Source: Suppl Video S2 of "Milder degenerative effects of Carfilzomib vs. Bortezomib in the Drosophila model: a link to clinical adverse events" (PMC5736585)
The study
The authors feed flies carfilzomib (CFZ) or bortezomib (BTZ), two cancer drugs that inhibit the proteasome, at doses chosen to inhibit its chymotrypsin-like activity to a similar degree. They compare the effects on adult tissues, including the heart.

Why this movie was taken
Heart problems are a reported side effect of these drugs in patients, so heart beating was filmed in flies. This is the representative movie for flies given 75 µM CFZ in their food for 14 days; companion movies show untreated control flies (S1) and flies given 5 µM BTZ for 14 days (S3). It is a single-panel colour view of one preparation, with no fluorescent marker described. About 30 s of beating is shown; the file has 730 frames, about half of them distinct. No clock, scale bar or labels are visible in the first and last frames. The strain, sex and preparation for this movie are not stated in the text available, and no structure in the frames is labelled.

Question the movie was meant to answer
How does the heart beat, in rate and regularity, in a fly fed CFZ for 14 days?

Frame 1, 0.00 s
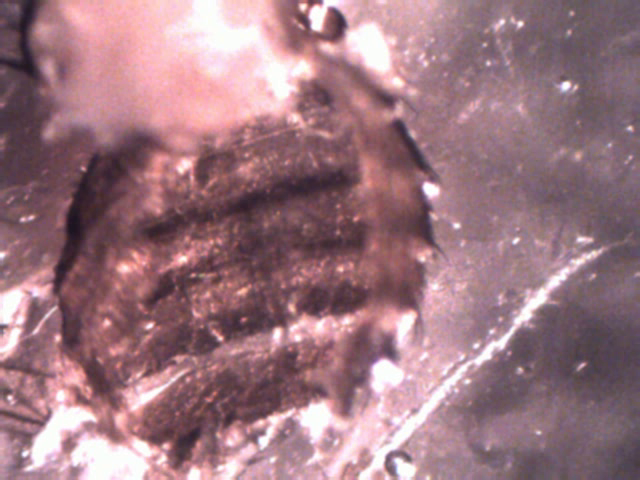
The system is the adult fly heart, a muscular tube that runs along the dorsal midline beneath the abdominal cuticle. Its thin cardiomyocytes beat myogenically: pacemaker depolarisation brings in calcium, circular myofibrils narrow the tube, and haemolymph that entered through the ostia is pushed along an open circulation. Alary muscles suspend the tube, with pericardial cells and fat body alongside.

Cardiomyocytes do not divide, so they rely on proteasomes to clear damaged sarcomeric, mitochondrial and channel proteins. CFZ blocks the chymotrypsin-like site irreversibly, whereas BTZ does so reversibly. After 14 days of CFZ feeding, the movie asks whether this heart still keeps a steady rate and rhythm.

The abdomen appears to have been opened ventrally and is probably viewed from inside: pigmented tergite bands cross it, and granular tissue, probably fat body, lies over the cuticle. Bristles along one flank point away from the large pale mass, which may be the thorax, suggesting that this end is anterior. The heart should then cross the bands near their middle, but I cannot trace its walls with confidence. Nor can one frame show whether the tube is contracted or relaxed, or even beating; rhythmic movement along the midline will have to reveal it.

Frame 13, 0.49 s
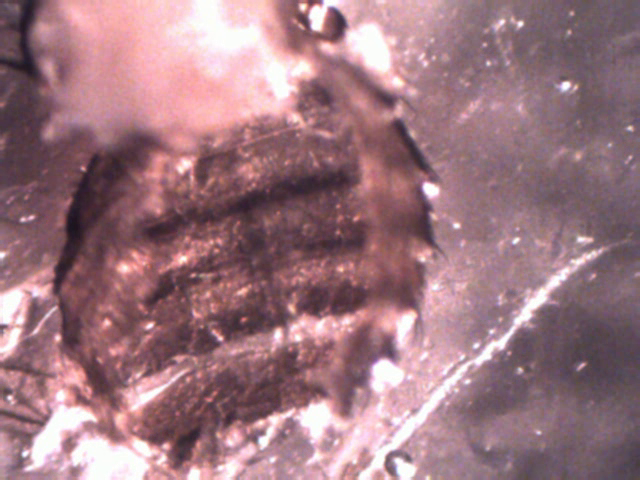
The heart is beating. A narrow dark strip along the midline crosses the posterior tergite bands near their middle. It is paler and less defined at 0.00 s, and its edges jump at about 0.16 and again at 0.41 s. By 0.49 s it is sharp and dark, with its edges back where they lay between the jumps. The bristled flank and tergites stay still, so cardiomyocytes are narrowing the tube locally and no body-wall muscle is moving the abdomen.

Each displaced state lasts only about a tenth of a second, and the edges then return to the darker, wider state. The brief paler state is therefore probably systole and the darker one diastole, when the tube is open and filling. Further forward, near the presumed thorax, the tissue over the midline also shifts, so more than one segment is working. Two beats are too few for a rate, but after 14 days of CFZ this heart still has a working pacemaker, calcium cycling and myofibrils.

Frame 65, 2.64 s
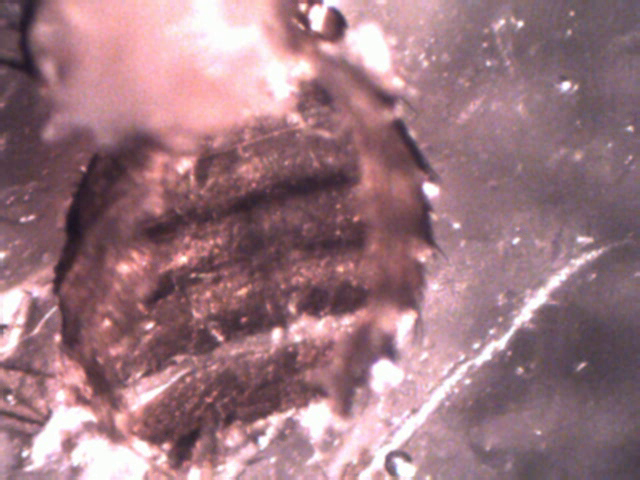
The heart is beating fast. About ten contractions pass along the posterior tube between 0.58 and 2.64 s, most of them 0.16 to 0.25 s apart, which is 4 to 5 per second. Each one pulls the strip's edges aside for about a tenth of a second before the dark relaxed tube returns. At 2.64 s the heart is caught in a contraction, which is why the strip merges with the tissue around it. The tergites and flank hold their positions, so the heart muscle itself is moving.

The rhythm is not perfectly even. After 0.99 s the posterior tube makes no full stroke until 1.40 s, while the part nearer the presumed thorax contracts at 1.07 and 1.24 s. Later in the interval the forward segments usually narrow about 0.08 s after the posterior ones, as at 2.39 and then 2.47 s. A wave of depolarisation running from the rear toward the thorax would do this and would drive haemolymph forward. At this rate a delay of one view could be misread by a cycle, so the direction is only probable.

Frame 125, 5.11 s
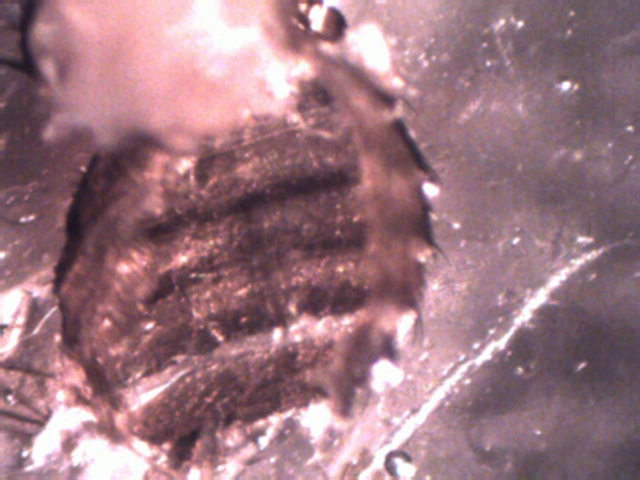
The heart keeps beating, but its two halves come apart. The posterior tube contracts about every 0.2 s until 4.12 s, and the forward part follows up to about 3.54 s. The forward part then falls silent for 1.3 s while the posterior tube goes on contracting strongly at 3.63, 3.87 and 4.12 s. Its muscle is not exhausted, because it contracts again at 4.86 and 5.11 s. The simplest reading is that excitation from the posterior cells failed to spread forward for several beats, as in a conduction block, though a long refractory period in the forward cells would look similar.

The posterior tube then falters too. After 4.12 s only weak movements appear, near 4.53 and 4.78 s, before a strong beat at 5.11 s that both regions share. The pacemaker or the coupling between cells is therefore becoming irregular. The tergites and flank stay still, so no body-wall contraction is disturbing the heart. The movie alone cannot say that CFZ is the cause.

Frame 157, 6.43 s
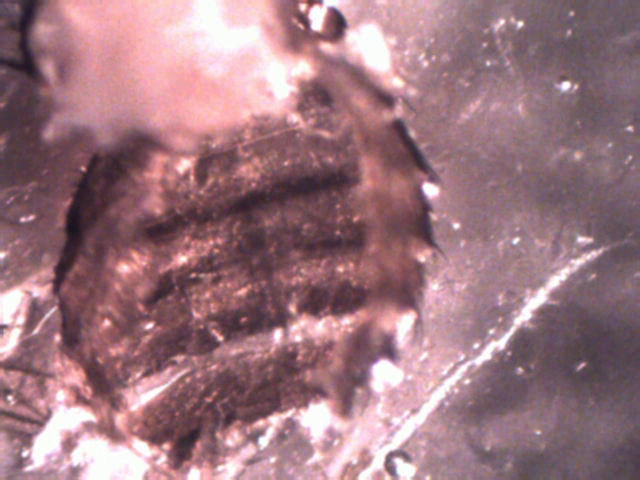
The heart stops. It makes three more clear contractions, at 5.36, 5.69 and 6.02 s. They are now about 0.33 s apart instead of about 0.2 s, so the pacemaker slows before it fails. In each of them the posterior tube narrows and the part nearer the presumed thorax follows about 0.08 s later, the last at 6.10 s. This again fits a wave travelling forward. The final strokes are as large as the earlier ones, so contraction ends through loss of rhythm and not through gradual weakening of the muscle.

After about 6.2 s the walls stay put. The dark strip is sharp at 6.43 s because the tube has come to rest in the open, relaxed position it held between beats. Stopping in diastole means the cardiomyocytes are no longer being triggered; a calcium-overload contracture would have held them narrowed. The tergites and flank are still, so body movement did not set this off.

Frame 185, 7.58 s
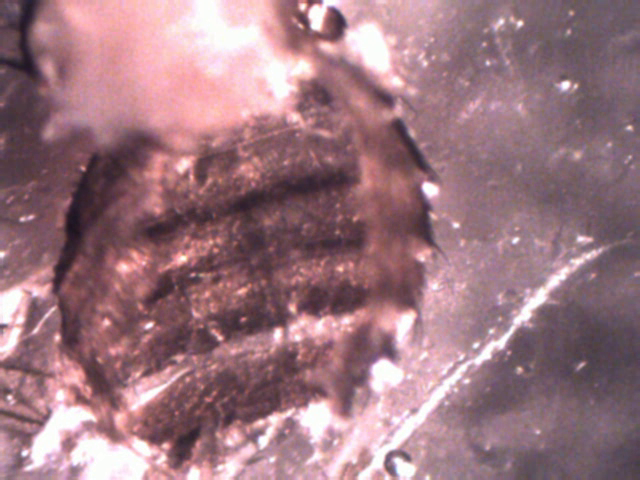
The heart remains stopped. For the whole of this 1.15 s the posterior tube and the part nearer the presumed thorax hold the open, relaxed position. At its earlier pace it would have beaten about five times. The strip stays sharp and dark throughout, as it looked between beats, and the resting tube is neither narrowed by contracture nor slackened beyond its diastolic width.

This is a true pause in beating, because strokes as large as those before 6.1 s would have been plain. The pacemaker cells are probably failing to reach threshold, or their excitation is failing to spread; the frames cannot separate the two. In fly larvae, pulling or pressing on the heart stops it in diastole through a mechanosensitive channel (PMC2932686), but here the preparation was at rest when beating ended. The whole field, substrate included, is jogged slightly from 7.5 s, which is not a heartbeat.

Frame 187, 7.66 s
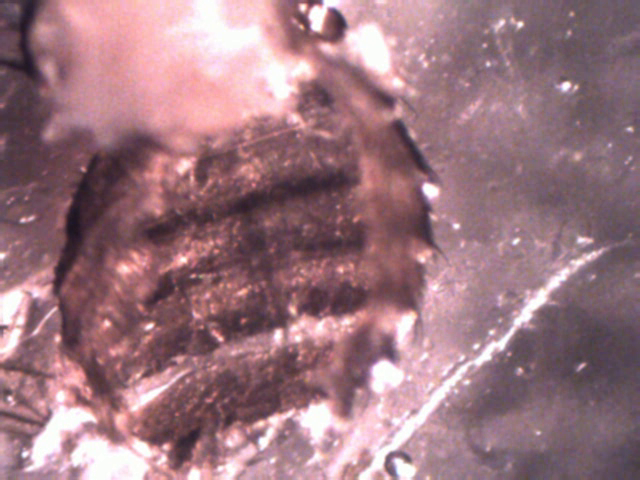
The heart is still in diastolic arrest. Nothing along the tube moves separately from its surroundings in this 0.08 s. The tergites, flank, granular tissue and the surface beneath the fly all shift together by a tiny amount, so the preparation has been jogged, and the slight change in the strip is not cardiomyocytes starting to shorten.

The jog comes about 1.5 s after the last beat and so cannot have caused the arrest. It also works as an accidental stimulus: mechanical disturbance can change fly heart activity, yet this small one triggers no immediate contraction. Either it is too weak to matter, or the pacemaker cells are far from threshold.

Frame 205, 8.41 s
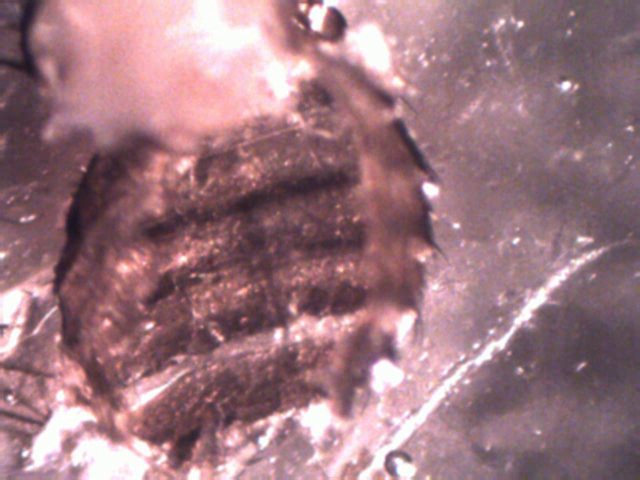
The heart makes no contraction in this 0.75 s. The whole preparation drifts back after the jog and has settled by about 8.4 s. Once it has, the posterior and forward tube lie where they did before, in the relaxed position, with the strip dark and well defined.

The arrest has now lasted more than two seconds, in a heart that earlier beat 4 to 5 times a second. Such a gap is far beyond beat-to-beat variation; it is an asystole. The muscle was contracting fully until the moment it stopped, so a failure to generate or conduct the trigger explains the silence better than sarcomere damage. If 14 days of CFZ contribute, a likely route is damaged channels, calcium-handling proteins or mitochondria that the blocked proteasomes fail to clear, leaving pacemaker depolarisation unreliable. That remains a guess from a single fly.

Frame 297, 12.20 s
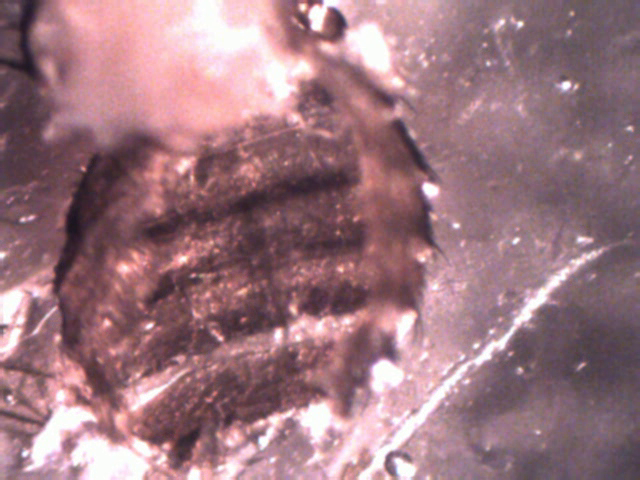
The heart stays arrested through all of these 3.8 s. Neither the posterior tube nor the part nearer the presumed thorax contracts once, and the strip keeps its relaxed course and width across the tergites. At the opening rhythm it would have made some fifteen beats.

The tube holds its resting position without widening further or slowly tightening. Passive wall tension and the alary muscles are therefore probably keeping it open, and there is no sign of loss of tone or of contracture as the arrest goes on. While it lasts the heart pumps no haemolymph. In an opened abdomen the loss of flow may matter little, but in an intact fly it would leave circulation to body movements. Asystoles become commoner in old fly hearts (PMC4087024), so a long pause is a recognised sign of an unstable pacemaker, though not one specific to CFZ.

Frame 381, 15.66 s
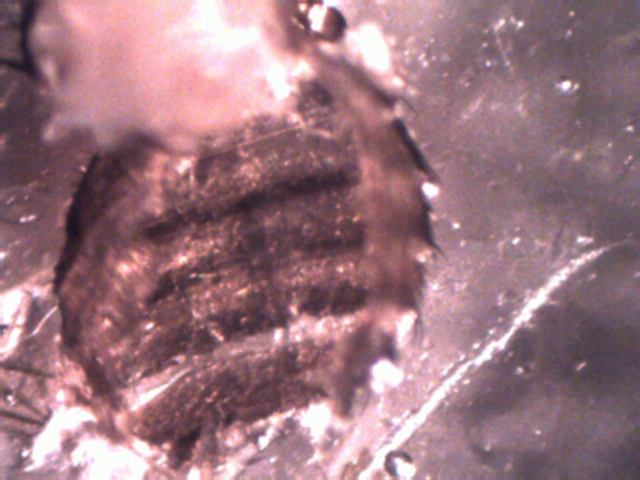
The heart remains in diastolic arrest. In these 3.5 s neither region of the tube makes a full contraction, and the walls keep their resting place. The one hint of activity is a very faint movement at about 12.5 s, roughly a tenth of a normal stroke, confined to one spot on the posterior tube and gone in a single view.

If that flicker is real, a few posterior cardiomyocytes may have fired without recruiting their neighbours, as expected where excitability or coupling is too low for a wave to spread. It is close to the detection limit and does not recur, so it could be noise. The arrest now exceeds nine seconds. The body wall is quiet, so no mechanical load from abdominal movement appears to be holding the heart still.

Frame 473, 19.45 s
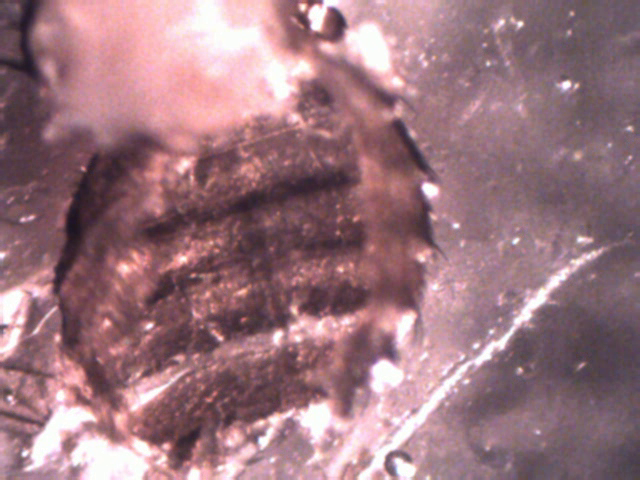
The heart is still not beating, but its posterior part is beginning to stir. Until about 18.7 s the walls rest in the relaxed position. From about 18.8 s the posterior tube creeps toward its contracted position, by roughly a tenth to a fifth of a full stroke by 19.45 s, and its two edges show as faint paired lines. The part nearer the presumed thorax does not join in, and the surrounding tergites and flank keep their places.

A slow, local tightening like this could be tone building in posterior cardiomyocytes as calcium rises or the membrane drifts toward threshold. That would be pacemaker activity too weak to trigger a whole beat. Tension from the alary muscles is an alternative the frames cannot exclude. The arrest has now lasted more than 13 s, and the absence of a full stroke means excitation is still not spreading along the tube.

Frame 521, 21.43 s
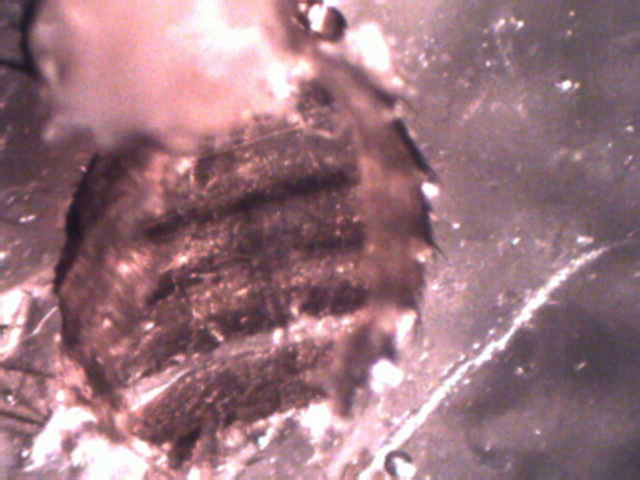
The heart restarts. Partial movements of the posterior tube, about a third of a full stroke, appear at 19.70 s and again near 20.0 s while the forward part is still quiet. The first full beat comes at 20.27 s and ends an arrest of about 14 s. Strong contractions follow at 20.52, 20.77 and 21.18 s, with weaker-looking ones at 21.02 and 21.43 s. The gaps shorten from 0.25 s toward 0.16 s, so the heart warms up within one second to its earlier 4 to 5 beats per second.

Activity returns first at the posterior end, so the cells that restart the rhythm probably lie there. The forward part then contracts at 20.27, 20.60, 20.85, 21.02 and 21.43 s, mostly with or just after the posterior beats. Full strokes on the first beat show that the myofibrils and calcium supply survived the pause intact; what failed was the trigger. The brief two-walled look gives way to softer views as the tube contracts.

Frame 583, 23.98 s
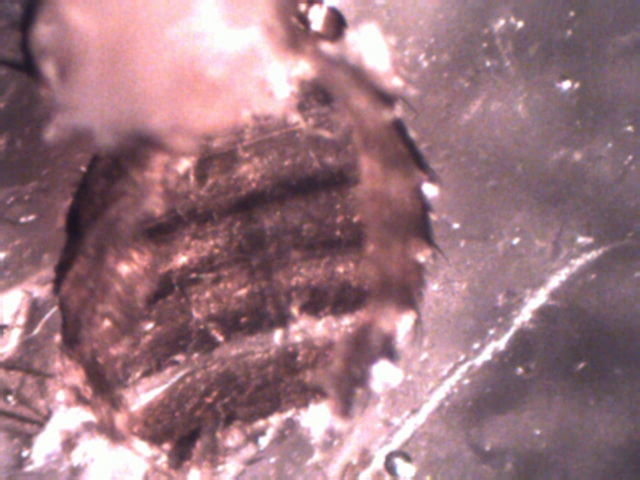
The heart beats fast again, but only part of it keeps up. Ten strong contractions run through the posterior tube between 21.59 and 23.82 s, mostly 0.16 to 0.25 s apart, with a gap from 21.76 to 22.34 s broken only by a weak movement. The part nearer the presumed thorax contracts only five times, at 21.68, 22.01, 22.42, 22.83 and 23.16 s. In several cases it does so one view after a posterior beat. Roughly every second posterior beat seems to reach it, as in a 2:1 block, although a brief stroke could fall between views.

After 23.16 s the forward part stops altogether while the posterior tube carries on. The strip looks soft when caught in contraction, as near 22.7 s, and sharp when relaxed, as at 23.98 s. Forward cells that can contract strongly but drop beats probably recover too slowly for this rate or receive too weak a current from behind. A silent forward segment would also blunt the forward push on haemolymph.

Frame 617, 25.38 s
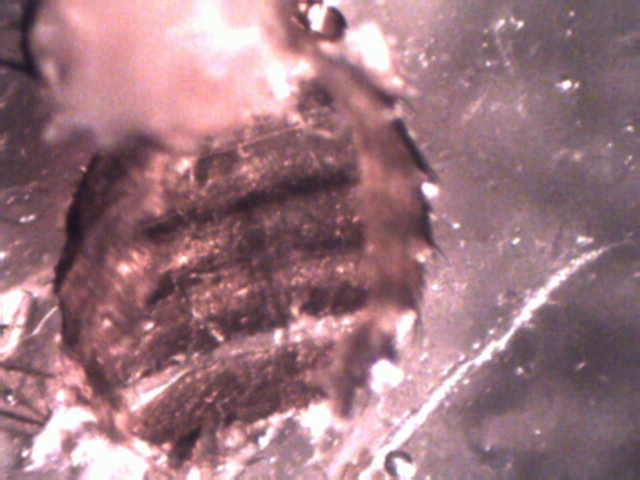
The posterior heart goes on beating while the part nearer the presumed thorax stays still. Strong posterior contractions fall at 24.07, 24.23, 24.48 and 24.64 s. Only a weak one follows near 24.89 s, and the next strong stroke comes at 25.30 s, so the rhythm drops out for about two thirds of a second and recovers. None of these beats produces movement in the forward segments, which hold their relaxed position throughout.

The block between the two regions, which began after 23.16 s, is therefore complete for the time being. Brief sampling cannot explain it, because several strong beats in a row would have to be missed in one region and caught in the other. Cardiomyocytes conduct through gap junctions, so poor coupling or prolonged refractoriness at some point along the tube would leave the forward cells untriggered. Whether CFZ causes this by impairing protein clearance is not shown.

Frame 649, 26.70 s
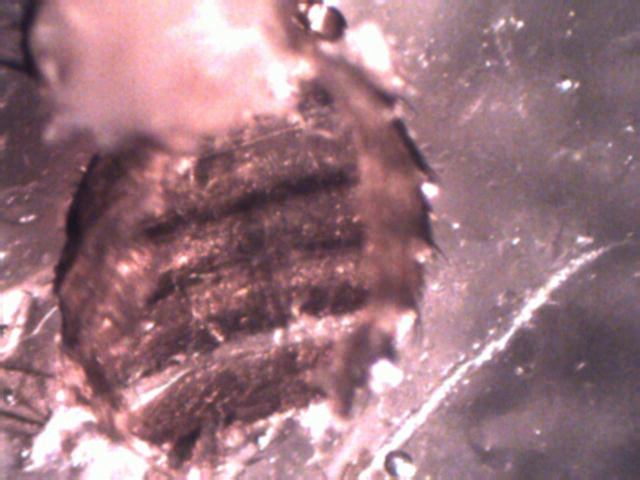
Conduction along the heart recovers. The posterior tube contracts at 25.47 and 25.71 s, weakly near 25.88 s, and then at 26.13, 26.37 and 26.62 s. The part nearer the presumed thorax, silent for three seconds, joins in again at 26.21, 26.46 and 26.70 s. Each of its strokes comes about 0.08 s after a posterior one, with its two walls drawing toward each other. This is the clearest sequence of a wave starting at the rear and travelling toward the thorax.

Recovery comes as the beats settle to about 0.25 s apart instead of the shortest gaps of about 0.16 s. That fits forward cells that can follow a slower drive but fail at a faster one, as incomplete repolarisation or slow calcium reuptake would cause; this is an inference from timing alone. The forward cells contract at full strength after their silence, so they were not injured, only untriggered. The tergites and flank stay still.

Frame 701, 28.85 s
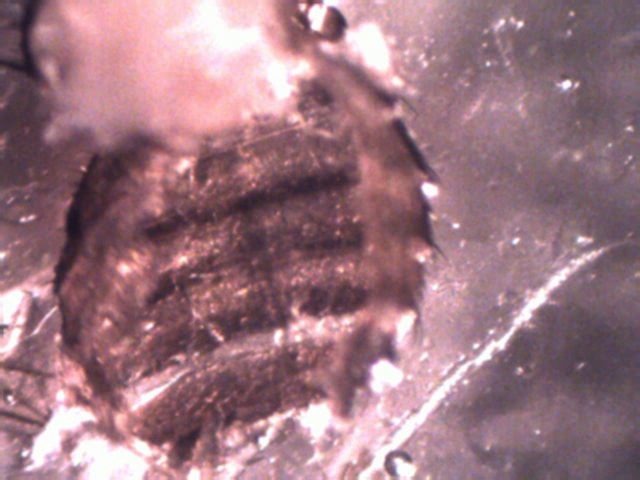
The heart slows and stops a second time. A strong posterior contraction at 26.95 s is followed by a weak one near 27.20 s and a last one at 27.61 s. The part nearer the presumed thorax contracts at 27.03, 27.28 and 27.61 s. Beats are now about 0.25 to 0.4 s apart, so the drive falters before it ends, as it did before the first arrest. By about 27.8 s both regions lie still, and they stay so to 28.85 s.

The tube again rests in its relaxed position, with the strip dark and steady, so this too is arrest in diastole and not a spasm. The active spell lasted about 7.3 s after a 14 s pause. A heart that alternates between bursts of rapid beating and long silence has contractile muscle but an unreliable pacemaker. Fly hearts with reduced proteasome function in heart muscle also beat irregularly, at 0.2 to 4 beats per second (PMC9649605), which fits this pattern without proving that CFZ caused it here.

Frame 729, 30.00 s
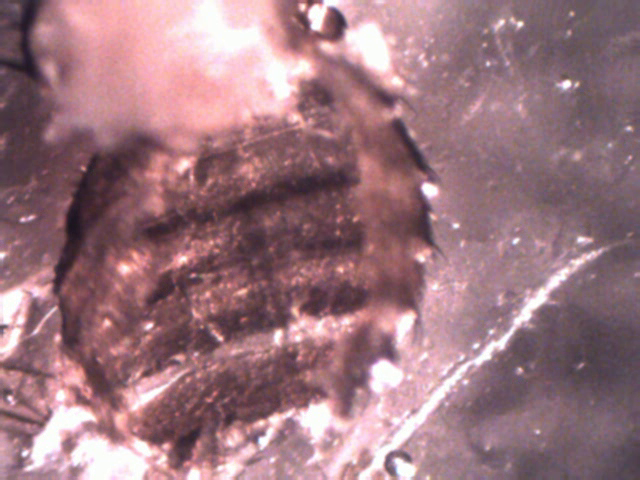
The heart ends the recording at rest. No contraction occurs in the posterior tube or in the part nearer the presumed thorax during this last 1.15 s, and the walls keep the open, relaxed position they took up when beating ended at about 27.7 s. This second arrest has lasted at least 2.3 s and is still going on. The bristled flank and tergites stay still, so the body wall plays no part.

Over the half minute the heart beat in two bursts, up to about 6.1 s and from 20.3 to 27.7 s, and was silent in between and at the end. Within each burst the pace reached 4 to 5 beats per second with strokes of full size, so 14 days of CFZ have not abolished contraction in this fly. Regularity is what is lost: long asystoles, dropped beats, and forward segments that sometimes fail to follow. Unstable pacemaking and conduction would explain all three. One heart cannot show how common they are under CFZ.

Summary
The adult fly heart is a dorsal muscular tube. Its cardiomyocytes set their own rhythm, shorten as calcium enters, and push haemolymph through an open circulation; alary muscles hold and help reopen it. Cardiomyocytes do not divide, so they depend on proteasomes to clear damaged proteins, which CFZ should impair.

In this probably ventrally opened abdomen, the heart is the strip crossing the tergites along the midline, dark and sharp when relaxed and softer during brief contractions. It beats about 4 to 5 times per second from the start, falters after 4.1 s, slows, and stops at about 6.1 s. It then rests in diastole for about 14 s. The posterior tube stirs from about 18.8 s, full beats return at 20.27 s, and the heart stops again at about 27.7 s. The part nearer the presumed thorax fails to follow the posterior tube at 3.5 to 4.9 s and 23.2 to 26.2 s. The tergites and flank stay still apart from a brief jog of the whole field near 7.6 s.

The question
This heart beats fast but very irregularly. Roughly 50 to 60 contractions of the posterior tube can be seen in 30 s, about 1.7 to 2 per second on average. They are packed into two bursts with a pace near 4 beats per second, separated by a 14 s arrest, with a second arrest of at least 2.3 s at the end. So the low average comes from pauses, not from a slow beat. In the control movie the heart beats throughout, with roughly 100 contractions in about 30 s and no gap longer than about 0.8 s. The BTZ movie shows about 20 isolated beats, with gaps of up to about 3.7 s, though a disturbance of that preparation makes its count less sure. With about 12 views per second, beats faster than 5 per second may be undercounted. One fly per treatment cannot prove a drug effect. In later work, reduced proteasome function in fly heart muscle gave irregular beating of 0.2 to 4 per second, against 3 to 3.6 in controls, and metformin lessened the arrhythmia caused by CFZ or BTZ (PMC9649605).

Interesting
1. Both arrests are in diastole, and the first beat after 14 s is full sized. The trigger probably fails while the contractile machinery remains able to work. High confidence for the diastolic arrest, moderate for the cause. Intracellular recording or a cardiac calcium reporter during a pause would show whether the pacemaker falls silent or fires without contraction, and electrical pacing would test excitability.

2. The forward segments drop beats, sometimes for 3 s, while the posterior tube contracts strongly. This looks like conduction block. High confidence that the regions separate, moderate for block. Calcium imaging along the whole tube, with gap-junction and potassium-channel staining in CFZ and control hearts, would test poor coupling against slow repolarisation.

3. The posterior tube tightens and twitches before the restart and usually leads the forward part by about 0.08 s, so the active pacemaker is probably posterior. In other work the fly heart alternates retrograde and anterograde beats, with separate innervation at its two ends (PMC12965717). Moderate confidence, since the lag is one view. Filming at over 100 frames per second, with the nerves cut or intact, would settle direction and whether loss of nervous input prolongs the arrests.

